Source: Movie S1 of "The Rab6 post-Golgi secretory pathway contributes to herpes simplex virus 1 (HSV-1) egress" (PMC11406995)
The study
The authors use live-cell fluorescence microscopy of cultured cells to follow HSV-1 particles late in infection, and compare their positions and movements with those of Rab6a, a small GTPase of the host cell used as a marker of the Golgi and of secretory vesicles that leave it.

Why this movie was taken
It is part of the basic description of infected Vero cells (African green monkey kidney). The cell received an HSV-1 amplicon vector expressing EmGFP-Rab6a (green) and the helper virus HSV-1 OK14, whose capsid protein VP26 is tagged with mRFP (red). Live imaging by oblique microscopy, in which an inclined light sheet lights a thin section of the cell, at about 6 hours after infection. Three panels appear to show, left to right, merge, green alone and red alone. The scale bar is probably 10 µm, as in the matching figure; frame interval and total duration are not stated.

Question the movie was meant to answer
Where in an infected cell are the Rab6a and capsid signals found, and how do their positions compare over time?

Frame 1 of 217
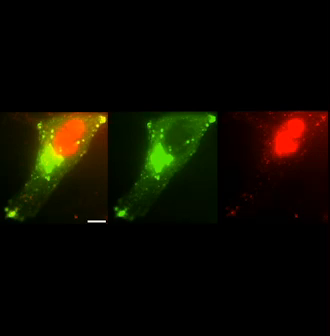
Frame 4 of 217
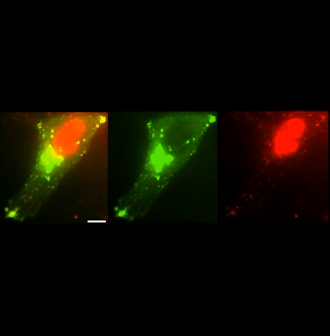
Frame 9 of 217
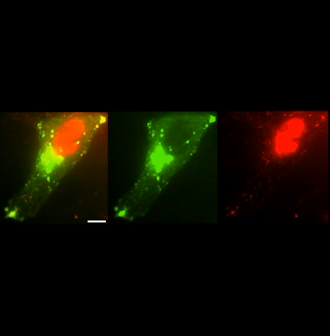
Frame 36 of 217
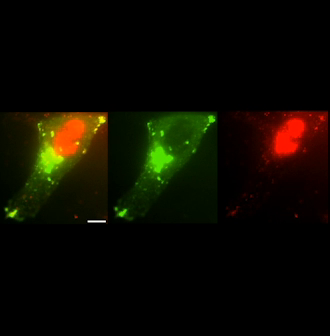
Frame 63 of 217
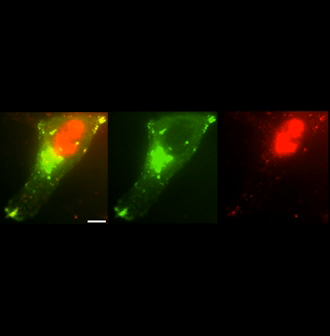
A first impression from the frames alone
Nuclear VP26 becomes two lobes as zones of low signal open from opposite sides. Seen: at frame 1 the VP26 area is almost a filled oval, with a small notch on the side facing the margin. From about frames 43-60 a second dim zone appears on the opposite upper edge. Both zones enlarge, and by frames 170-213 two saturated lobes are joined by a narrower waist. The Rab6a-poor nuclear area in the other channel shows no matching waist. Inference: a nuclear region that excludes capsids may be growing, or capsid-rich zones may be separating. Replication compartments and marginalised chromatin are known to reorganise the HSV-1 nucleus, but a two-sided opening during one short recording is not explained by the background. Gradual bleaching below saturation could reveal a pre-existing pattern, and nuclear rotation or focus drift could also contribute.

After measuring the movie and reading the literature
Fading overexposed nucleus only seems to split
In the one cell filmed, the virus-filled nucleus seems to split into two lobes because an overexposed image fades by about a quarter in 36 seconds, uncovering an uneven pattern that was already there.

Only one VP26-filled nucleus is available (1 of 1), and neither raw data, 3D stacks nor a DNA label exist here. Within that limit the case is clear.

The nucleus is packed with capsid protein VP26 and shown far too bright: much of it sits at the ceiling of 255. As the first reader saw, the white area turns from a notched oval into two lobes with a waist, from 542 clipped pixels at frame 1 to 285 at frame 205, with flicker on the way. Does VP26 leave the waist, or does the nucleus simply fade?

It fades. Unclipped pixels keep 0.728 of their starting value at the rim, 0.730 in the margin-side notch and 0.715 in the Golgi-side zone. Compared in twelve time windows, zone and rim agree within 3%, and 22 of 24 intervals include equality. The final two-lobed image, brightened by the one factor measured at the rim and clipped again, recreates the early filled shape with overlap 0.92, against 0.51 unscaled and 0.975 between neighbouring early frames. An artificial extra loss of 10% in the zones lowers the waist overlap from 0.88 to 0.76, so an opening of that size would show; 5% would not. The outline keeps its area, tilt and position.

The paper's own figure agrees. Fig 2C prints the same cell with less clipping and shows both lobes and both dim zones. Vesicle positions, matched by eye, place it at about frames 15-20, before the second zone seemed to appear at 43-60.

Three measurements lean the other way. At frames 86-94 the clipped waist is 38 px where 51 are predicted, and at 154 it is 22 against 30. The margin-side zone fades 1-3% more than elsewhere once it leaves clipping. Unclipped zone pixels show no matching loss, and the rest of the nucleus is over-predicted at 86-103 too. A few per cent of local change is therefore not excluded.

The movie lasts 36 s. In live Vero cells, capsid-rich regions enlarge as chromatin is displaced between 4 and 12 hours. The fixed unevenness here may be that pattern, but its identity, and whether the fading is bleaching, are inferred. The same shrinking of clipped areas occurs in S3 (1162 px to 0) and S2 (10470 to 951 px), in the Rab6a channel. The observation is real as a display change; the biological reading is not supported.

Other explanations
(a) Capsid-excluding region grows or capsid-rich zones separate within 36 s: about 3%. For: mid-movie waist 38 vs 51 px, E zone 1-3% extra fading. Against: zone/rim 0.98-1.03 in all windows; lobes already in Fig 2C. (b) Rotation or drift: about 1%. Against: angle changes about 1 deg, centroid about 0.5 px. (c) Focus or tilt: about 2%. For: small uniform defocus could add dimming and could give the 1-3% E difference. Against: outline area and axes constant within about 2%. (d) Frame-to-frame brightness flicker (frames 4, 5, 8, 10, 13, 21 are about 7-10% brighter at the rim): real and modulates the clipped area, but cannot give the overall fall. (e) Rab6a-positive vesicle over the nucleus: one lies at the margin notch in the other channel; it accounts for neither zone's change.

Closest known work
Nearest: PMC8673650 (opened, passages): VP26-mCherry plus Hoechst in live Vero cells at 4, 8, 12 hpi; capsids concentrate in chromatin-empty regions that enlarge over hours. Same: uneven nuclear VP26 in Vero cells. Differs: DNA label, hours between time points, no splitting in seconds. PMC5473834 (opened, passages): VP5 throughout the replication compartment, chromatin peripheral, fixed 24 h. PMC3432071 (opened, passages): nuclear patterns of tagged VP26; mRFP-VP26 least prone to aggregate of the tags tested. PMC7871415 (opened, passages): bleaching lowers intensity at unchanged protein density and blurs boundary estimates; same principle without clipping. Nothing biological is left as new.

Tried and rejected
Extra dynamic range in green/blue values of the red panel: none usable. Differential zone decay: none above about 3%. An offset (affine) fading model: improves the match at most times but leaves the frame 86 mismatch. Rotation/drift: not found. Waist in the Rab6a nuclear shadow: not seen by eye. Repeat in S2, S3: not testable. Literature on clipping plus bleaching: no direct match.

